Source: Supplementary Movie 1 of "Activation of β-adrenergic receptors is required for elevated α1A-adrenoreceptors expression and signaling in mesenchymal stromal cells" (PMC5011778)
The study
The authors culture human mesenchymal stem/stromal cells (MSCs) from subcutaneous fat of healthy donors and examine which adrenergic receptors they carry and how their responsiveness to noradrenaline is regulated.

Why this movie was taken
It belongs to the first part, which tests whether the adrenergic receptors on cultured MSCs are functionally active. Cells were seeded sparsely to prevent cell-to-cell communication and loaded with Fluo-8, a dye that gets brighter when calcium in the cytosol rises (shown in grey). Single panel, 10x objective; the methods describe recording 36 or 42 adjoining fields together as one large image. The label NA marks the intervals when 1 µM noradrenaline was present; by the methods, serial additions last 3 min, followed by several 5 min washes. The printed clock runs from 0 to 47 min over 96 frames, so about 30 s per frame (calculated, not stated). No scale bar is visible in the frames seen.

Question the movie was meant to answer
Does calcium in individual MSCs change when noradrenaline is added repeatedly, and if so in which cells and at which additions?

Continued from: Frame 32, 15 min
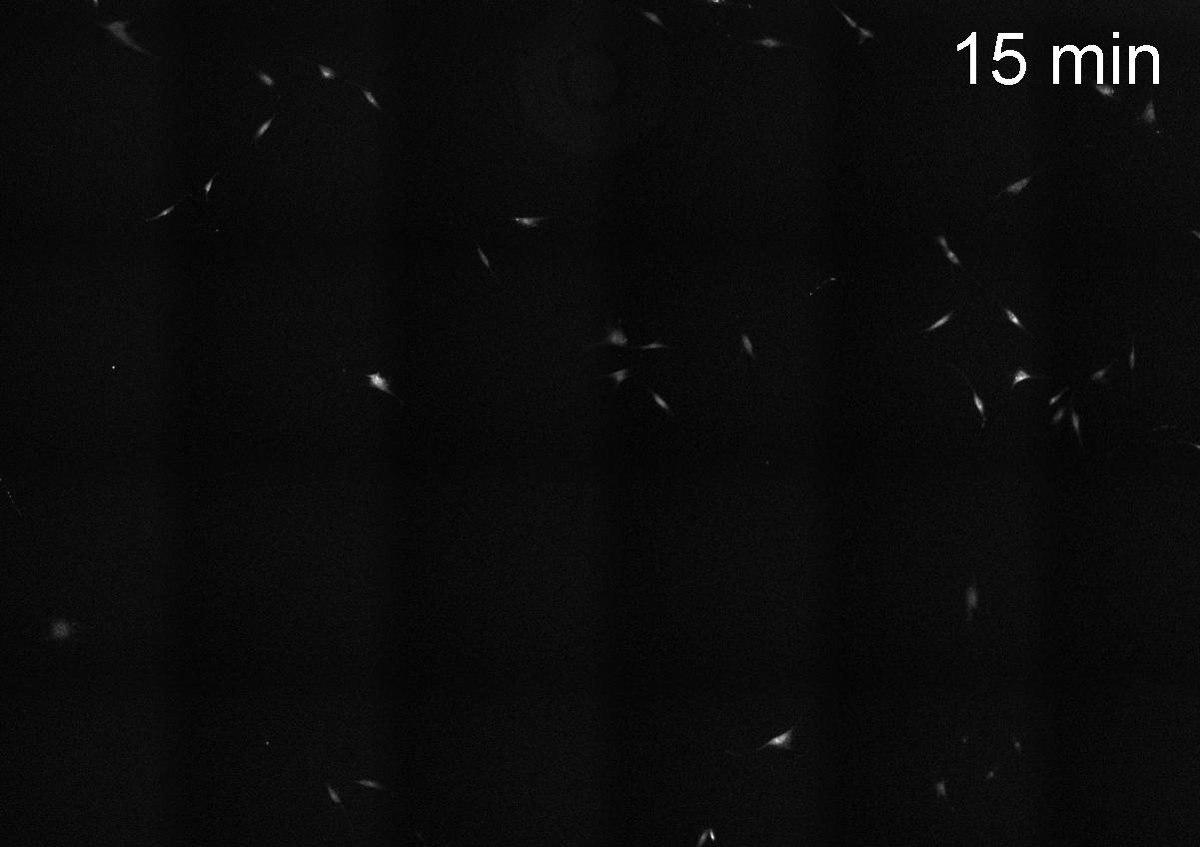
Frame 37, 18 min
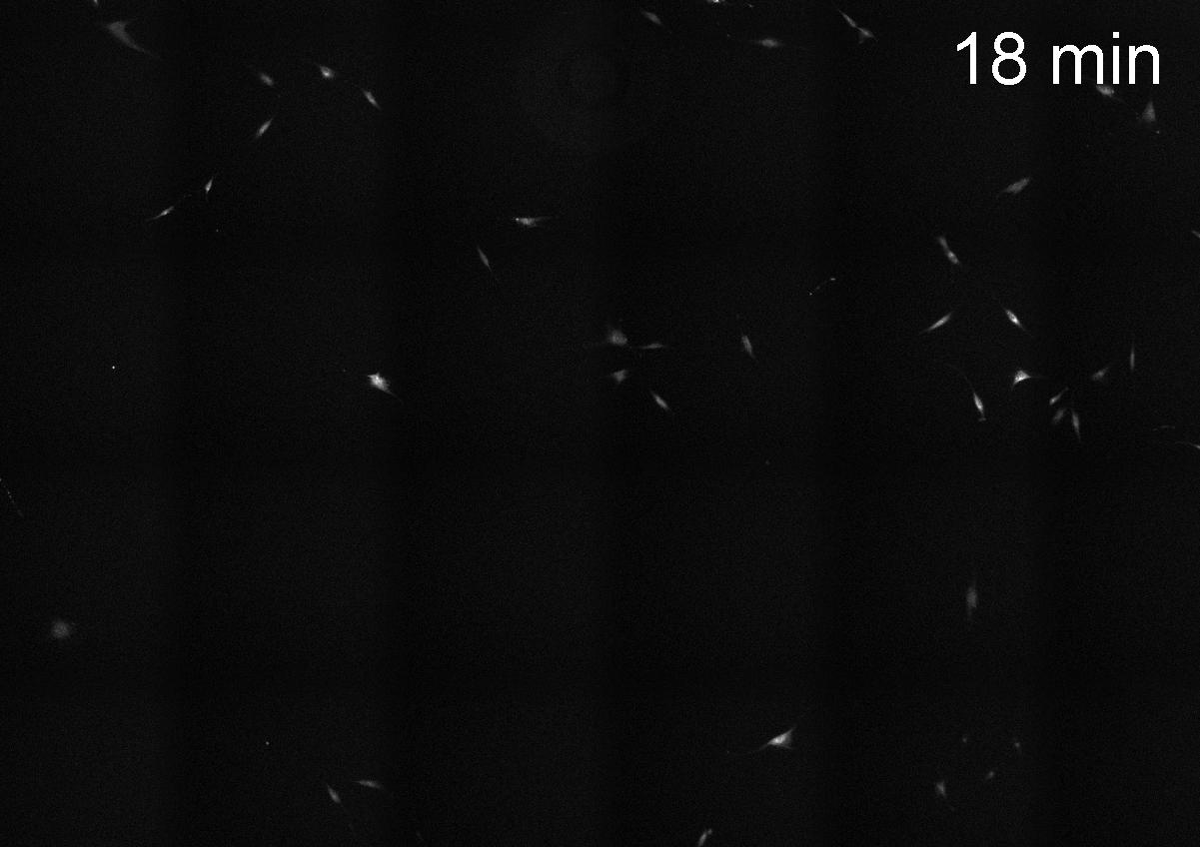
The cell at the lower edge pulls in its folded process: the bright process is shorter and dimmer by 16 min, collapses to a small bead at the tip of the body within another half minute, and stays there to 18 min. The order suggests a process that had let go of the dish, carried a brief calcium rise and then retracted. In other cells calcium promotes contraction and the release of adhesions, but whether calcium started this retraction or followed it cannot be told here.

The other cells stay at rest through these two and a half minutes without noradrenaline. The lone spindle shows no rebound, which strengthens the idea that its plateau needed agonist, though it is still one cell. The flat cell at the far left is also quiet. With no flares among the other cells, spontaneous calcium activity looks uncommon here, so the earlier rises are more likely responses to the drug, although sampling every 30 s or so could miss brief spikes. Receptors and calcium stores are probably recovering during this pause; only another dose can test that.

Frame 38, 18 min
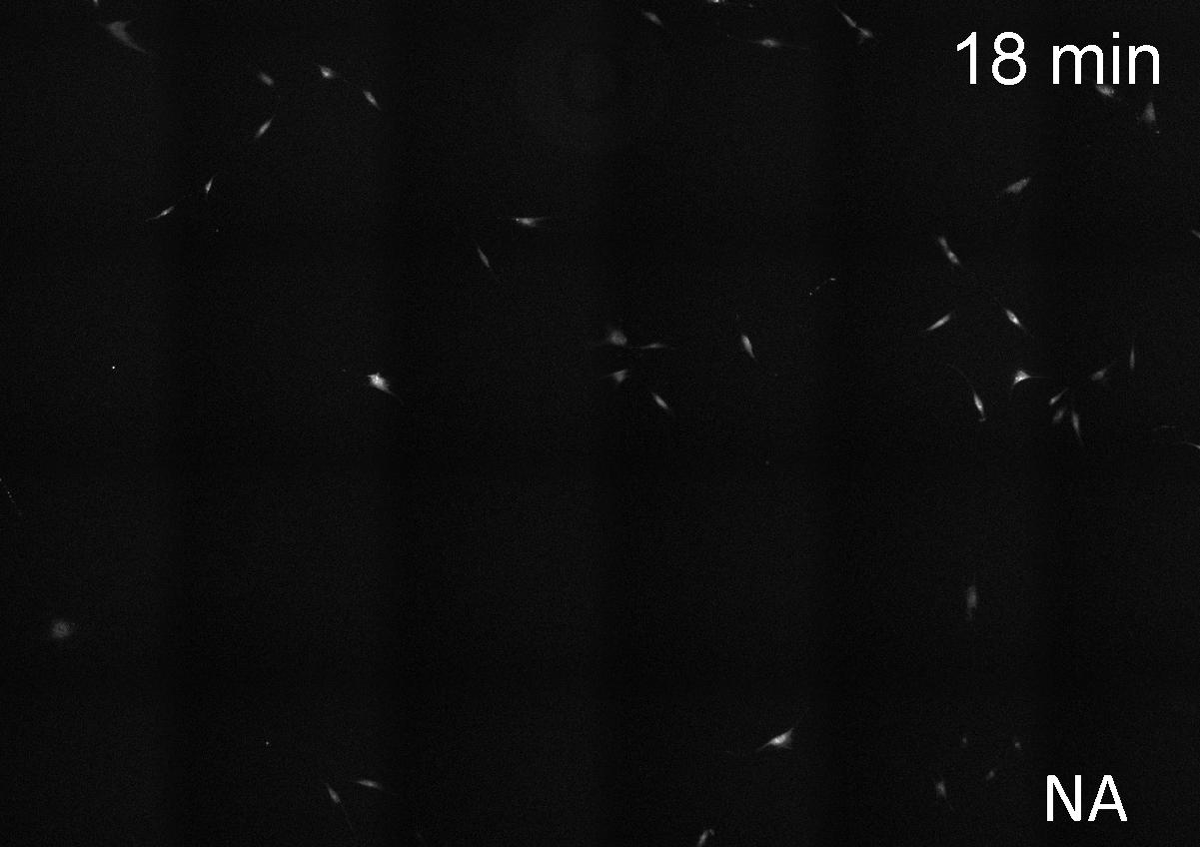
The cells meet noradrenaline again after a pause of about four and a half minutes, and the earlier strong responders are already starting to answer. The lone spindle between the central and right-hand groups brightens by about two thirds and the lower-left spindle by about a fifth. Both had been very steady during the wash, so these are early calcium rises rather than noise. Their receptors are therefore again able to drive release, from stores that hold some calcium. The flat cell at the far left stays dim and the triangular cell keeps its resting brightness; the drug may still be reaching them.

The thin processes of the triangular cell and of the bright cell near the lower edge shift slightly while their bodies keep their brightness, so fluid movement during the addition is more likely than a calcium-driven shape change. Whether previously silent cells will be recruited can only be judged in the coming frames.

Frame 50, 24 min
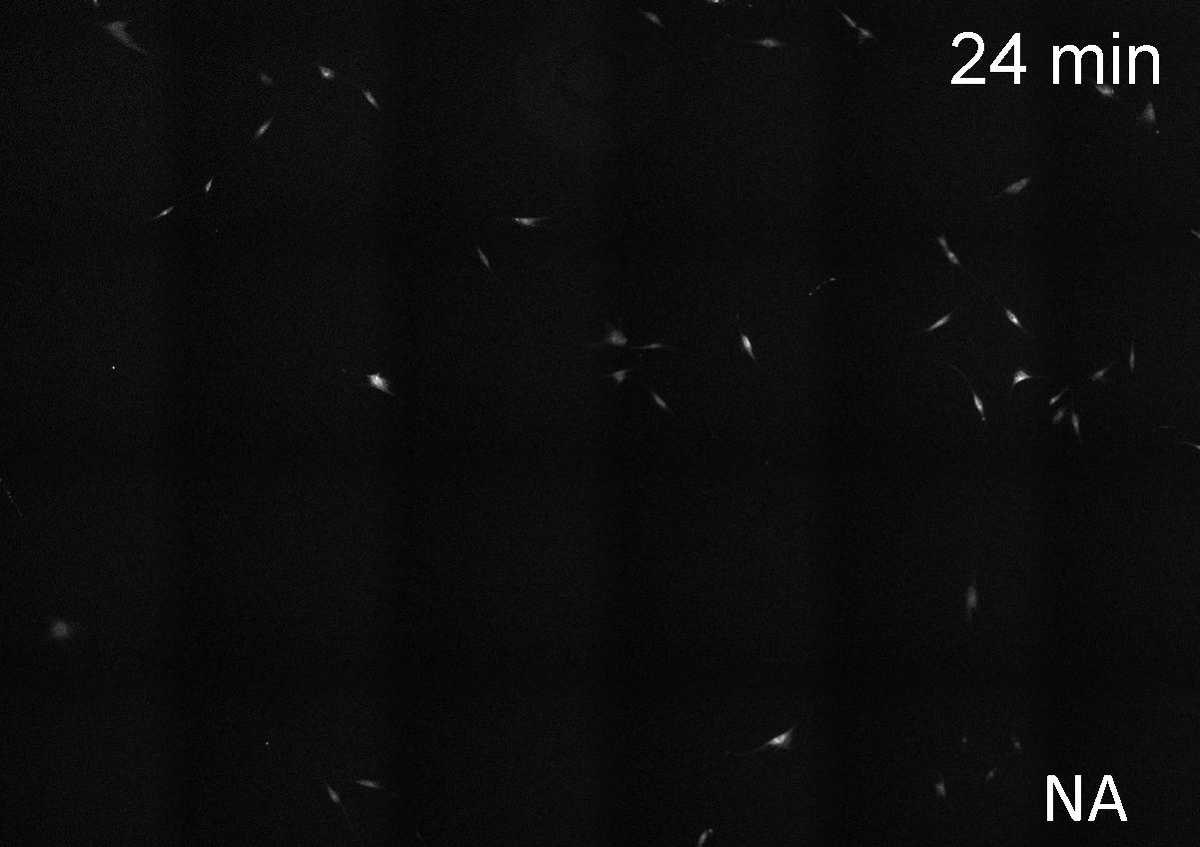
The same three cells that answered the first noradrenaline exposure answer the second, so calcium responsiveness looks like a lasting property of particular cells rather than chance firing. By 19 min the lone spindle and the lower-left spindle brighten almost as strongly as before, and the flat cell at the far left flares over its body and spread edges, at least as strongly as at first. The triangular cell itself stays silent, but one slender spindle in the group beside it rises by about 40% and settles within about two minutes, a weaker response that the first dose did not clearly evoke.

Recovery again differs between cells. The flat cell has lost nearly all its signal in the next frame, half a minute later, so its burst could easily be missed at this sampling rate. The lower spindle is near baseline by about 21 min. The lone spindle fades to a plateau of rather more than twice its resting signal, which it still holds at 24 min, as in the first exposure. All three must have kept or regained working receptors and releasable calcium during the wash. The flat cell shows no second flare by 24 min, so its earlier one was not a fixed part of its response.

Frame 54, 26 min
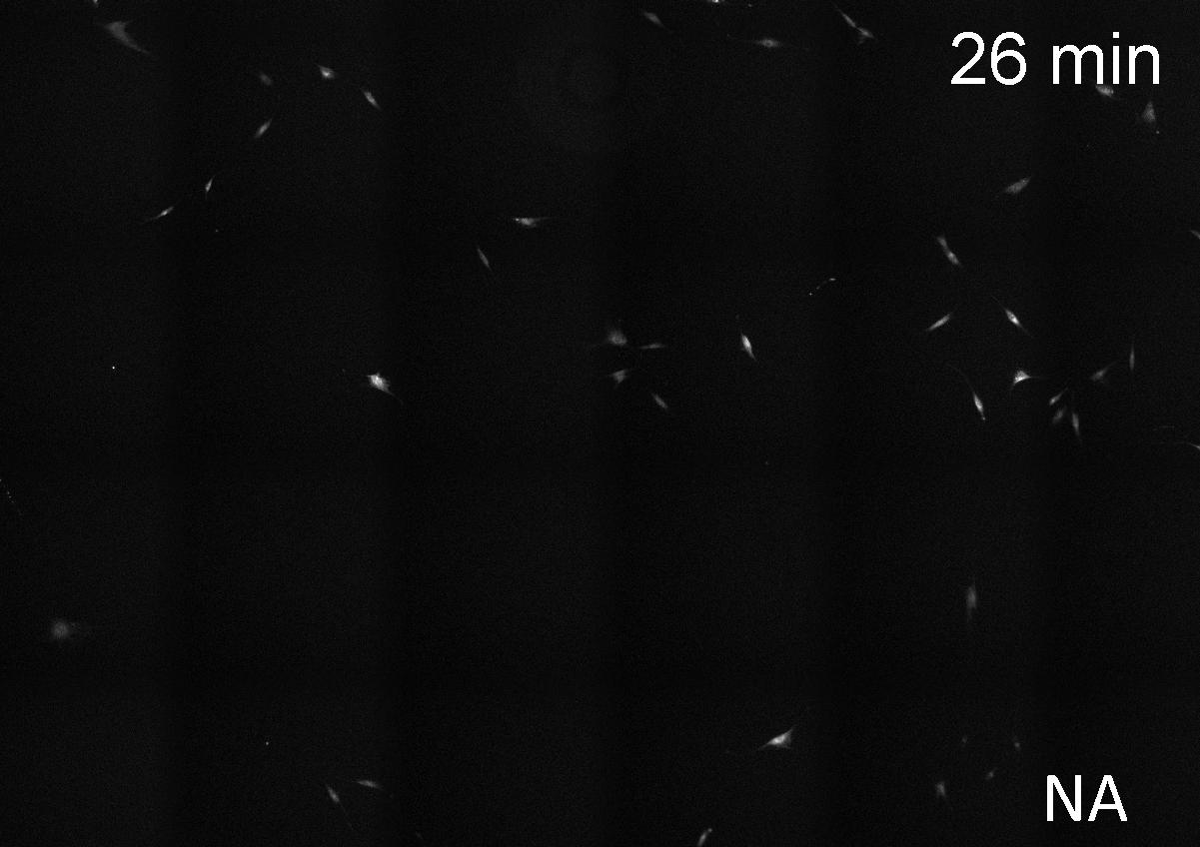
The cells keep their calcium steady through two more minutes of noradrenaline, so the initial burst has given way to maintained levels with the drug still present. The lone spindle between the central and right-hand groups stays as bright as at 24 min, at rather more than twice its resting signal. Its decline has therefore levelled off into a plateau in which calcium release or entry is balanced by the pumps, at nearly the same height as in the first exposure. Whether this plateau depends on the drug can be tested at the next withdrawal, where a sharp drop like the first would be expected.

The flat cell at the far left remains dim. In the first exposure it flared again about six minutes after the drug arrived, and the same delay has now passed without a flare, so that event was either spontaneous or needed conditions the cell no longer has. The triangular cell is still silent more than seven minutes into this exposure, which argues against a slow response but not against signalling through cAMP.

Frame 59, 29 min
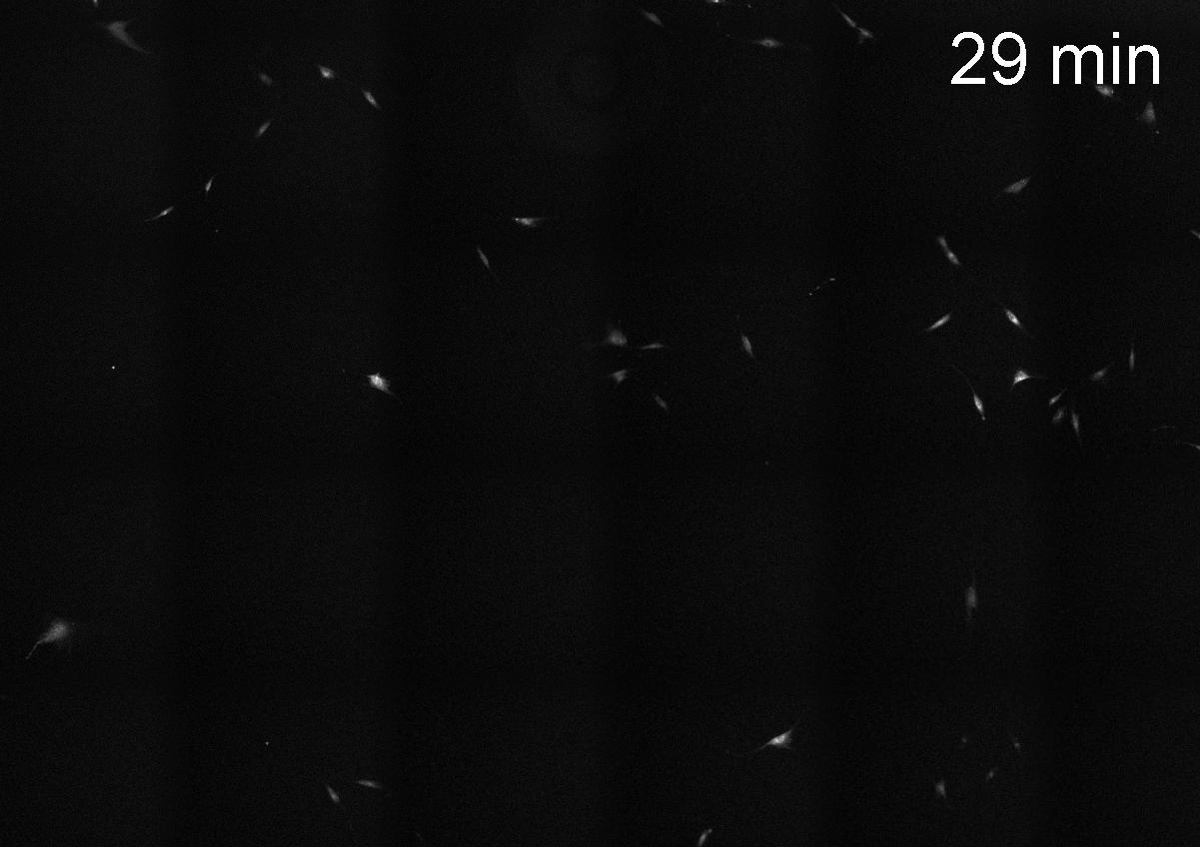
The lone spindle loses its calcium plateau a second time around noradrenaline withdrawal. It falls to rest over about a minute and is already low in the last NA-labelled frame, then stays low to 29 min. The repeat supports a plateau that needs agonist, with the label lagging the solution change slightly, though an early end of the plateau by itself is possible. The lowest spindle of the central group also loses about half its signal just after this, but it had not risen when the drug arrived and had been fading unevenly, so it may be losing dye or resting calcium rather than an agonist response.

The flat cell at the far left does the opposite: at 29 min, about a minute after the label disappears, calcium rises on one side of its body and along the process on that side, while its opposite spread edges stay dark. The process is shorter and thicker and points at a different angle from the one seen in this cell's earlier flares, so it is probably letting go of the dish. A beaded process at the nearby edge of the field disappears in the same frame, so a fluid disturbance may have pulled on both. This event is therefore different from the drug responses, and a mechanical trigger is a reasonable guess.

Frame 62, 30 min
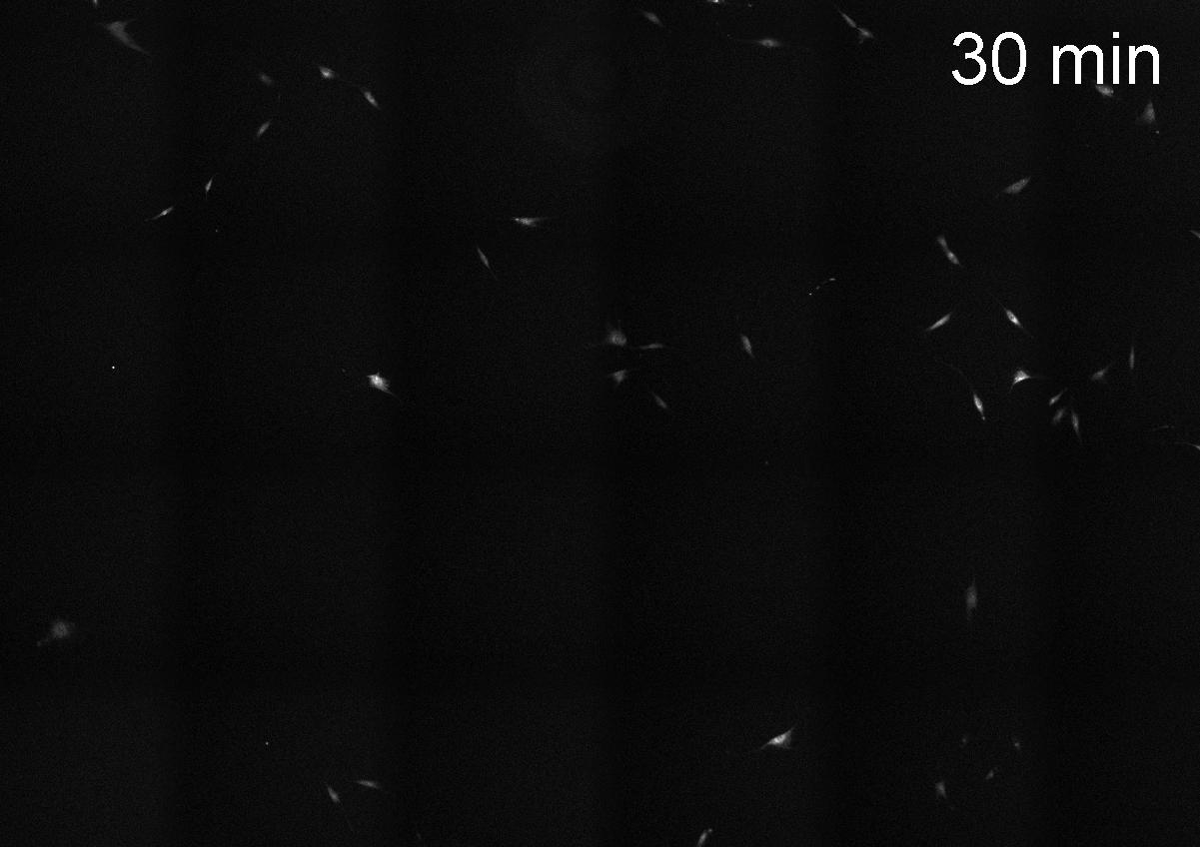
The flat cell at the far left clears its calcium and pulls in a process. Its body drops back to rest within about 30 s and stays there to 30 min with no second flare, which fits one short burst ended by pumps. The process on the side that flared stays bright and patchy for two more frames, then shortens to a small stub beside the body by 30 min. Swaying alone would not explain this steady shortening, so the cell is probably retracting a process that has detached from the dish.

In other cells, calcium helps drive contraction and adhesion release at a retracting end, while detachment can itself stretch the membrane and let calcium in, so either could have come first here. The event comes without noradrenaline and no other cell body joins it, so it probably reflects local mechanics or a spontaneous release in this cell, although a late effect of the wash remains possible.

The lone spindle stays low without rebound, and the triangular cell and its group remain steady.

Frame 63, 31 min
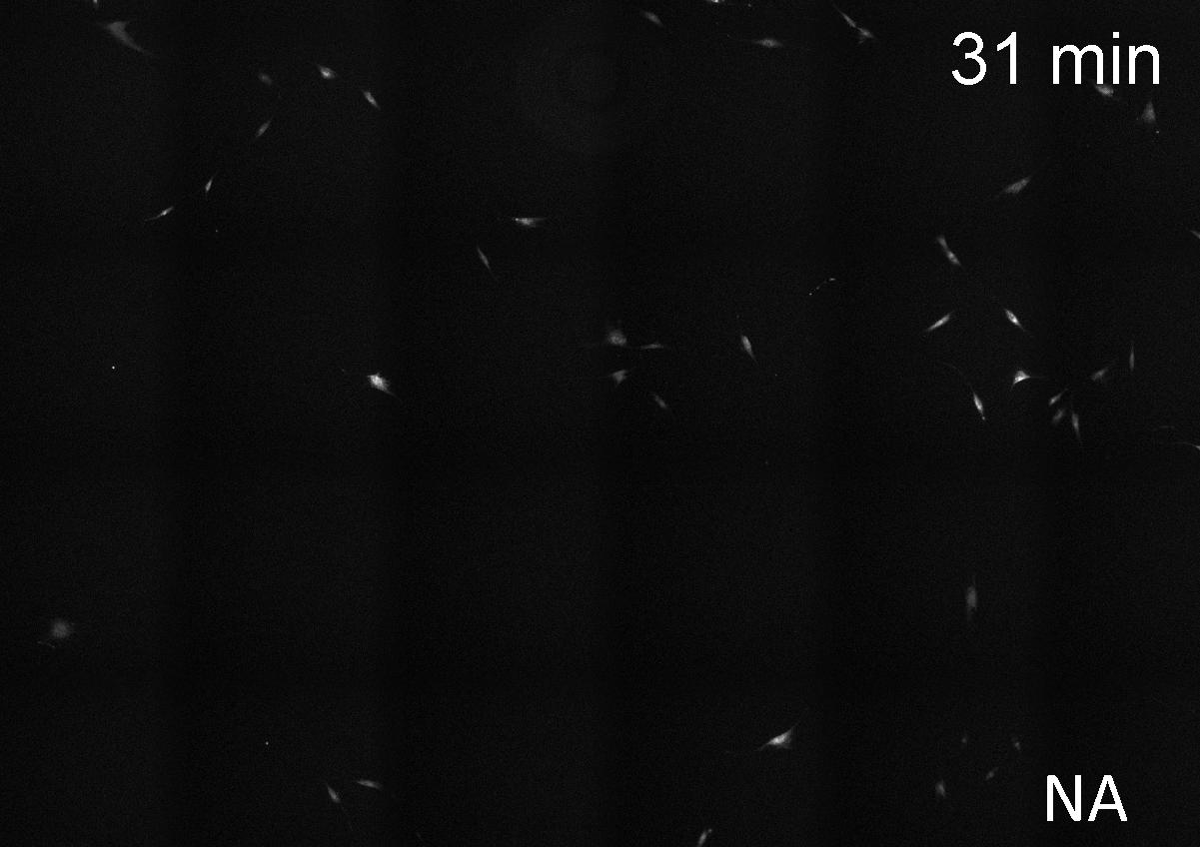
The cells meet noradrenaline for a third time, after about three minutes without it, and the lone spindle between the central and right-hand groups is already beginning to respond. Its body brightens by about a third and more of its lower process becomes visible, well beyond its steady level during the wash. A similar early rise opened its second response, so this is probably the start of Gq-driven store release. The lower-left spindle is only about a tenth brighter, and the triangular cell keeps its resting brightness.

The flat cell at the far left stays dim. Having flared about two minutes ago without added drug, it may enter this exposure with partly emptied stores, so a weak or absent answer from it would not show receptor desensitization. The bright cell near the lower edge shows more of its thin processes while its body holds steady, which fits fluid movement during the addition.

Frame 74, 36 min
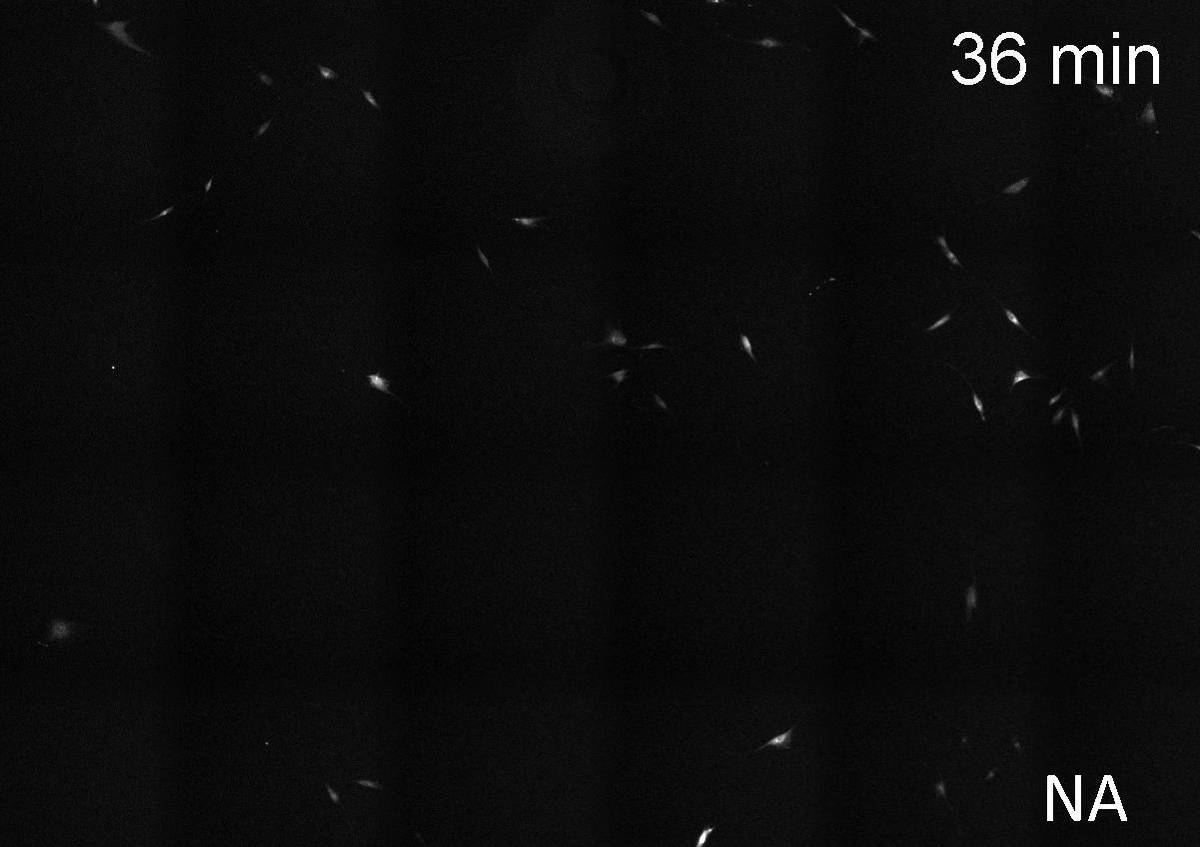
The two spindles answer noradrenaline a third time, so their receptors and calcium stores still work after about 30 minutes of repeated exposure. The lone spindle flares to its peak within half a minute of the label, then dims in a fast and a slower phase to a plateau of about twice its resting signal at 36 min. The lower-left spindle lags: it rises only slightly at first, is bright by the end of the 32 min mark, peaks at 33 min, and is back near baseline by 35 min. Its delay of about a minute and a half could reflect slower drug arrival or slower build-up of IP3 to the release threshold.

The flat cell at the far left shows no visible answer, which fits stores drained by its recent flare or desensitization, but its last response was bright in only one frame, so a burst between frames could be missed. The triangular cell and its group show no clear response.

The cell at the lower edge flares abruptly at 36 min, about five and a half minutes into the exposure, across its whole visible body and short tip, while its neighbours hold still. This is a calcium rise, unlike the local one in its process at 15 min. It did not respond when the drug arrived, so it is probably spontaneous.

